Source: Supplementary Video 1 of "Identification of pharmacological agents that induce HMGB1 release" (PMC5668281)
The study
The authors built a reporter line of human osteosarcoma U2OS cells to screen drugs for effects on where HMGB1, a chromatin-binding protein, sits in the cell. The cells stably express streptavidin carrying three nuclear localization sequences (the "hook") and HMGB1 fused to a streptavidin-binding peptide and GFP (HMGB1-SBP-GFP). The hook is designed to hold the reporter in the nucleus; added biotin competes for streptavidin and unlinks the two.

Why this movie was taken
The text cites Videos 1 and 2 together as real-time fluorescence videomicroscopy of reporter cells given the anthracycline mitoxantrone (2 µM in the matching still-image experiment), with or without biotin. The caption does not say which condition Video 1 shows, so the presence of biotin is unsure. Green is HMGB1-SBP-GFP; the hook is not labelled in this movie. Single panel, 64 frames, 144 by 144 pixels; no clock or scale bar is visible, and frame interval and total duration are not given.

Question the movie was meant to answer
Does the distribution of HMGB1-SBP-GFP within the cell change over time under this treatment, and if so, how?

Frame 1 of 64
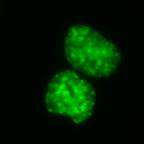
These two U2OS nuclei hold essentially all of the visible HMGB1-SBP-GFP, which fills both of them while the surrounding cytoplasm is too dark to trace the cell outlines. HMGB1 is a small, abundant protein that binds and bends DNA through two HMG boxes. In other work it stays on chromatin only briefly at a time, can shuttle through nuclear pores, and leaves the nucleus when it is modified or when cells are stressed; dying cells release it as a danger signal. Here the streptavidin-NLS hook adds a second restraint, which biotin would remove by occupying streptavidin. Mitoxantrone intercalates into DNA and poisons topoisomerase II, so the experiment asks whether that damage shifts the reporter within the nucleus or out of it, with chromatin binding and possibly the hook opposing escape.

At this point retention is intact. The reporter is uneven, with brighter patches and dimmer zones that probably follow chromatin density and nucleoli, although the unlabelled hook could also shape the pattern. The nucleus with the notched outline carries a dim elongated zone, perhaps a nucleolus or a fold in the envelope. Both nuclei have sharp borders, with no visible leakage. Nuclear confinement alone cannot reveal whether biotin is present, or how long the drug has acted.

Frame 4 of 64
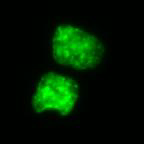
Both nuclei contract while still holding HMGB1-SBP-GFP. Each loses about a fifth or less of its projected area, with most of the loss between frames 1 and 3, and the gap between them widens. The notched nucleus changes most: its shallow notch becomes a broad concave bay between two lobes, and the reporter brightens by about a fifth, especially in its interior and beside the bay. The other nucleus brightens less.

The surrounding cytoplasm stays dark and the summed reporter signal falls by only about 4%, so the brightening reflects nearly the same amount of reporter packed into a smaller or thicker nucleus rather than new protein. The cells may be retracting and losing the actin tension that flattens nuclei, with a centrosome, Golgi or other cytoplasmic structure indenting the softened envelope. Chromatin compaction after mitoxantrone damage could contribute, but the coarse texture largely persists and there are no dense, separate balls of apoptotic chromatin. The dim elongated zone narrows but remains, so a nucleolus and a fold are both still possible.

Shape is therefore changing before any visible HMGB1 escape, and biotin status remains undecided.

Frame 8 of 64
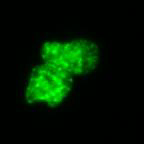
The nuclei are now being pushed or pulled together while HMGB1-SBP-GFP stays inside them. Their centres close by about a third, with both nuclei moving toward each other by similar amounts as well as sharing a sideways drift; the gap narrows to a thin dark line by frame 7, and by frame 8 the two abut or slightly overlap. With no membrane marker, their merged outline is not evidence of fusion. This reverses the earlier separation, so continuous cell retraction cannot be the whole explanation.

The un-notched nucleus also narrows and buckles, gaining a dent on the side away from the contact and a brighter body beside a dimmer lobe. Both indentations therefore face outward. Cytoskeletal forces, perhaps organised around centrosomes, could press the nuclei inward; invisible cell borders leave open whether these are neighbouring cells or one binucleate cell. The brightness difference probably reflects thickness or folding rather than HMGB1 redistribution.

The notched nucleus carries its dim zone along. The reporter keeps its granular texture and the cytoplasm stays dark. In companion Video 2 the nuclear clumps instead dissolve over frames 4 to 7 and a faint cytoplasmic glow follows, as expected if biotin freed the reporter from its hook. The absence of both changes here hints that this movie was made without biotin, provided the two share a time scale.

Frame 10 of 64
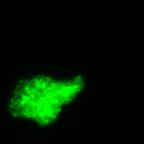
The nuclei spread briefly and are then crowded together abruptly, with HMGB1-SBP-GFP still confined to them. In frame 9 the notched nucleus rounds out, its bay shallows and its reporter dims, while its partner stretches away into a waisted shape. This reversal favours mechanical loading of a deformable nucleus over steadily progressing chromatin condensation, and it supports the idea that brightness follows packing or thickness.

By frame 10 the pair has shifted, and the waisted nucleus has travelled farther and collapsed against its neighbour, probably as the tapered wedge. A field shift could add shared displacement but cannot explain this relative movement and reshaping. Contraction or rapid retraction of the cell body is a likely cause; early detachment of a dying cell is another.

The brightest region probably combines nuclear overlap with compaction, and it hides the boundary and the dim zone. There are no separate apoptotic fragments, and the cytoplasm stays dark, so retention survives even severe deformation.

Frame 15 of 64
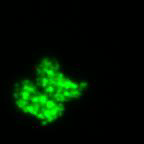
HMGB1-SBP-GFP is now reorganising within the nuclei. From frame 11 to 15 the nearly even reporter resolves step by step into coarse bright clumps separated by dimmer spaces. HMGB1 binds DNA, so the clumps probably mark chromatin condensing unevenly, perhaps as mitoxantrone damage pushes the cells toward death. The hook could contribute to the pattern, and a focus change could sharpen it. Loss of unbound reporter from between the clumps would also raise contrast, but the cytoplasm stays dark, so escape is not shown.

The pair also partly unfolds. A blunt lobe emerges abruptly by frame 11, probably from the tapered nucleus, which keeps its pointed end. A cleft then opens by frame 15, leaving two bodies in contact. That argues against fusion and fits overlap as part of frame 10's brightness. Chromatin change now seems to accompany mechanical deformation, although separate apoptotic fragments are still absent.

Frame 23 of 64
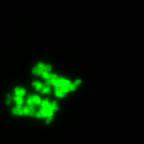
The chromatin-associated HMGB1-SBP-GFP is collapsing into fewer, denser masses. From frame 15 to 20 neighbouring clumps gradually merge as the spaces between them darken. Between frames 20 and 21 both bodies turn together by roughly 20 degrees in the same sense, as a unit, and then pull apart. The tapered nucleus becomes a knobbed band, with two clumps along its inner side set off by dark grooves; a dimmer piece also stands off the outer edge of the other nucleus. Because the clumping is progressive, focus alone is now a weak explanation.

The clumps stay joined to the band by reporter signal far above the dark cytoplasm, and the outer piece by a fainter bridge, so the nuclei have not clearly fragmented, although blur could span a narrow gap. Death-associated chromatin condensation fits best. In other work, HMGB1 becomes immobilised on apoptotic chromatin (PMC2713420), which would explain why the reporter stays with the masses. Aberrant mitotic condensation is an alternative, since HMGB1 can also stay on mitotic chromosomes, as companion Videos 3 and 4 show. The cytoplasm remains dark. Summed reporter signal falls by about 5% over the interval, which bleaching or a small dilute loss could explain.

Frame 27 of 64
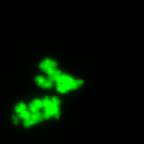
The two chromatin masses part further, and each moves as a linked unit with HMGB1-SBP-GFP still bound to it. The gap between them widens modestly through frame 26. The lobed mass with the ring-like hole turns through about 30 degrees by frame 27, yet it keeps its hole and its dim outer piece, while the tapered mass hardly turns. The two inner clumps look more joined and travel with the tapered nucleus. The pieces of each nucleus therefore stay together, held by chromatin bridges, a shared envelope or surrounding cytoplasm.

Apoptosis remains possible, but this cohesion and the short arm-like projections, which become less prominent by frame 27, give some weight to abnormal mitosis. In that case a spindle could be moving condensed chromosomes, and topoisomerase II poisoning could leave them entangled. Without a spindle or envelope marker, cytoplasmic contraction could equally explain the rotation. The cytoplasm stays dark, so retention still holds, most likely through chromatin binding; the hook may help if biotin is absent.

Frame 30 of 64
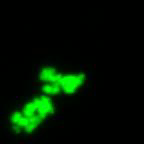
Both chromatin masses turn through roughly 20 degrees in the same direction, keeping HMGB1-SBP-GFP bound and their internal layout largely intact. The tapered mass swings its point away from its neighbour, while the lobed mass carries its hole and dim outer fragment around with it. Their centres shift sideways past one another, against the sense of that turning, so the pair is not rotating as one rigid body, and a simple shift or rotation of the field cannot explain it. The inner clumps now face the lobed mass across a narrow gap.

Forces in the surrounding cytoplasm, such as cortical contraction or microtubule pulling, probably turn each mass. Spindle rotation would look similar, but neither mass forms a clear plate or splits into sister sets, so abnormal mitosis gains little support. Apoptosis also remains unproven, with no new fragments. The cytoplasm stays dark, showing that HMGB1 retention survives this movement too.

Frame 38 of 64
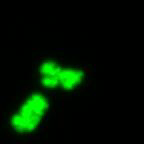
The lobed chromatin mass consolidates into a smoother, more compact body while keeping HMGB1-SBP-GFP. Its central hole fills step by step to a faint dim patch, its dim outer piece draws into the main outline, and its side projection rounds off. The tapered mass changes less: its two inner clumps move closer together and the space between them partly fills. Attraction between condensed chromatin surfaces, or inward pressure from envelope or cytoplasm, probably drives this. Slight defocus, or tilting of the lobed mass, could also hide some gaps.

The masses separate mainly in one step between frames 32 and 33. The lobed one keeps turning upright while its partner mostly shifts and rocks slightly, so they now move more independently. The outer piece rejoins its mass, so it was not a shed apoptotic body. Chromatin collapse in dying cells remains possible, as does clumping during failed mitotic exit. The cytoplasm stays dark, so no HMGB1 escape is detectable.

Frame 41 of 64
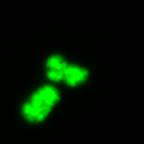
The chromatin masses draw back toward each other while keeping HMGB1-SBP-GFP. The gap closes mainly between frames 39 and 40, when the tapered mass dips toward its neighbour; from frame 40 to 41 the two shift together and the gap hardly changes. Because the field itself may drift, only this relative approach is secure, not which mass does the moving. Surrounding cytoplasm or a common cortex may be pulling them together, although invisible cell borders leave open whether they occupy one cell.

The lobed mass's dim centre is clearer again in frames 39 and 40, then fades. The cavity therefore persists, and small tilts or focus changes probably govern its visibility. In the tapered mass, a narrow groove still separates the inner clumps from the wedge, yet they travel together, suggesting a physical link.

Neither mass fragments, decondenses or separates into daughter sets, so dying and mitotically arrested chromatin remain possible. The cytoplasm stays dark, with no detectable HMGB1 escape.

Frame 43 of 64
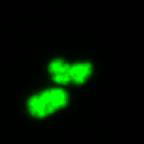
The two chromatin masses turn in opposite senses, like meshed gears, with HMGB1-SBP-GFP still bound to both. The tapered mass turns first, mainly by frame 42: its wedge swings away from the neighbour while its inner clumps dip toward it. The lobed mass turns mostly between frames 42 and 43, by roughly 20 degrees, bringing its long side to face the partner across a gap that barely changes.

Drift may add to their shared sideways shift, but it cannot turn them in opposite directions. Separate cytoplasmic forces could rotate each mass, or two rounded cells could be rolling against each other; neither can be seen. The paired arrangement resembles late mitosis, but these masses descend from two separate starting nuclei, so it is not evidence of sister separation.

The wedge and clumps turn together, supporting a physical link, and the lobed mass keeps its dim centre. No new fragments or cytoplasmic signal appear, so retention persists.

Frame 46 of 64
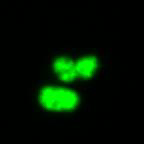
The chromatin masses keep counter-rotating, and HMGB1-SBP-GFP stays with both. The lobed mass turns through about 30 degrees, fastest between frames 43 and 44, and slides alongside its partner. It carries its dim spot around, so this is physical turning rather than a redistribution of HMGB1. The tapered mass turns only slightly the opposite way, mainly by frame 46. Continued torque from cytoplasm or cortex, or rolling of two rounded cells, remains plausible.

The masses also change shape differently. The lobed one loses the indentation facing its partner and becomes a smoother oblong, probably through further chromatin packing, although tilt could hide the groove. In the tapered mass, the cleft between wedge and inner clumps deepens, leaving a narrow, dimmer neck. That neck may be a stretched chromatin bridge; overlap or blur could also span the gap, so fragmentation is possible but not shown. The cytoplasm remains dark, with no detectable HMGB1 escape.

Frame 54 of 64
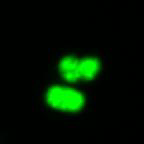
The chromatin masses settle into a compact, quieter state while HMGB1-SBP-GFP stays bound to both. The tapered mass draws in: its wedge moves back against the inner clumps, mostly by frame 50, its outer corner blunts, and the narrow neck becomes broader before the arrangement holds nearly steady. This weakens the idea that the earlier cleft was the start of fragmentation. A chromatin link or shared envelope may be recoiling, or cytoplasm pressing the parts together, although a tilt could also shorten the mass.

The lobed mass ends only about 5 degrees further round, rocking slightly on the way, so the strong turning seen earlier has largely faded. Its dim spot becomes hard to see, probably through packing or tilt, but the signal is clipped over about a third of this mass, which could hide it. A sideways shift shared by both masses may be drift.

The clumps remain distinct and neither mass decondenses, so dying and arrested mitotic chromatin both remain possible. With the cytoplasm still dark, no HMGB1 escape is detectable.

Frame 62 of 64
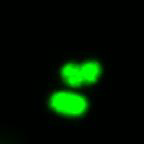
The chromatin masses stay condensed and still hold HMGB1-SBP-GFP, while the internal gaps of the tapered mass fade as it brightens and packs slightly tighter. Its two inner clumps remain faintly separable to about frame 61 and look like one lobe, broadly joined to the wedge, only at frame 62. A notch remains on the outer side. Further packing of condensed chromatin would explain this, but the signal is now clipped over much of the mass, so tilt, defocus or display limits could equally hide the gaps, and true fusion of the clumps is not shown.

The lobed mass becomes uniformly bright, with a nearly constant area and only small back-and-forth rocking. The pair's shared displacement may be drift, and the gap between them changes little, so the forces that turned them earlier are no longer conspicuous.

The masses neither split nor re-form an expanded interphase nucleus. That fits dying chromatin or a failed mitosis without separating the two. A faint glow at the field edge is not continuous with the masses and probably comes from another cell. The cytoplasm around the pair stays dark, so no escape is detectable.

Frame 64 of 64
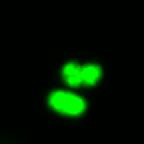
The two chromatin masses end the movie condensed and still holding HMGB1-SBP-GFP, though not motionless. Both tilt roughly 10 degrees in the same sense over frames 63 and 64, little more than the rocking of the preceding frames, so passive jostling of loosely attached cells explains it as well as any cytoplasmic pull. In the tapered mass the two inner clumps become faintly distinguishable again, so their blending was at least partly tilt, focus or clipped signal, not lasting chromatin fusion; the join to the wedge keeps its width.

Over the whole movie, the reporter has gone from filling two large nuclei to marking two compact bodies of about half the area, and the surrounding cytoplasm never exceeds about 2% of the nuclear signal. In companion Video 2 the cytoplasm reaches 5 to 11% while the nuclei are still intact, and after chromatin collapse the reporter floods the swollen cells. That looks like the biotin-released condition, so this movie probably shows mitoxantrone without biotin, with the hook and chromatin binding both holding HMGB1 in place. Dying chromatin is the better guess: in the untreated-looking companion Video 3, condensed chromatin soon splits into two sets that re-expand, which never happens here. Arrest cannot be excluded without a mitotic or caspase marker.

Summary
HMGB1-SBP-GFP reports where chromatin-bound HMGB1 sits. DNA binding and the streptavidin hook are both expected to hold it in the nucleus, while mitoxantrone damages DNA. At frame 1 the reporter fills two large nuclei. By frames 2–10 the nuclei shrink, indent and are driven together, with a brief respreading at frame 9, probably by cytoskeletal force or cell retraction. From frames 11–15 the reporter resolves into coarse clumps, and by frame 23 these have merged into fewer dense masses as chromatin apparently condenses. The two masses separate but their pieces stay linked. They turn repeatedly, in opposite senses between frames 41 and 46, through cytoplasmic force or rolling of rounded cells, and then quieten. By frames 54–64 one is a smooth oblong and the other a lobed body whose clumps remain faintly distinguishable. No re-expansion, sister separation or fragmentation is seen. The cytoplasm stays dark throughout.

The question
Yes, the distribution changes, but within the chromatin compartment rather than into the cytoplasm. The reporter goes from filling broad nuclei (frame 1) to coarse clumps (frame 15), then linked dense masses (frame 30) and two compact bodies (frames 46 and 64) covering about half the starting area. Cytoplasmic signal never exceeds about 2% of nuclear signal. Summed signal falls by about a fifth by frame 20 and then nearly levels off; bleaching or a small dilute loss could explain that, and later clipping of the brightest chromatin hides further changes.

The companion movies make the condition readable, though still by inference. In Video 2 the nuclear clumps dissolve early, the cytoplasm reaches 5–11% of nuclear signal while nuclei are intact, and after chromatin collapse the reporter floods the swollen cells. Video 4 shows the same smoothing and cytoplasmic glow in cells that still divide, so it probably results from biotin alone; Video 3 shows neither. Video 1 therefore probably shows mitoxantrone without biotin, and the hook probably helps to prevent escape. One pair of nuclei per movie, and different times and stages of death, limit that comparison.

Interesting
Both nuclei condense over the same interval (frames 11–23). They could share one cytoplasm, as in a binucleate cell, or respond alike to the drug. The synchrony is fairly clear; its cause is a guess. A membrane marker and many nuclear pairs would test it.

Nuclear shrinkage and buckling (frames 2–10) precede obvious clumping, since the texture hardly changes until frame 12. Mechanical loading could soften or strain nuclei before chromatin collapses, or early drug damage could drive both. I am confident of the order in this pair, not of causation. Actin and lamin markers, with a myosin inhibitor, would help.

Condensed chromatin keeps its reporter for some 40 frames (23–64), whereas in Video 2 collapse is followed within about three frames by release. The hook may hold HMGB1 even in dying cells, or these cells may not yet have reached the stage when Video 2's cells leaked. Chromatin also turns fuzzy and clumped in Video 2 after the early smoothing, so the hook is probably not needed for clumping. Longer imaging with a membrane-integrity dye would separate these. Dying chromatin is favoured over mitotic arrest because cells in Video 3 divide and re-expand soon after condensing; caspase, lamin and mitotic markers would settle it.

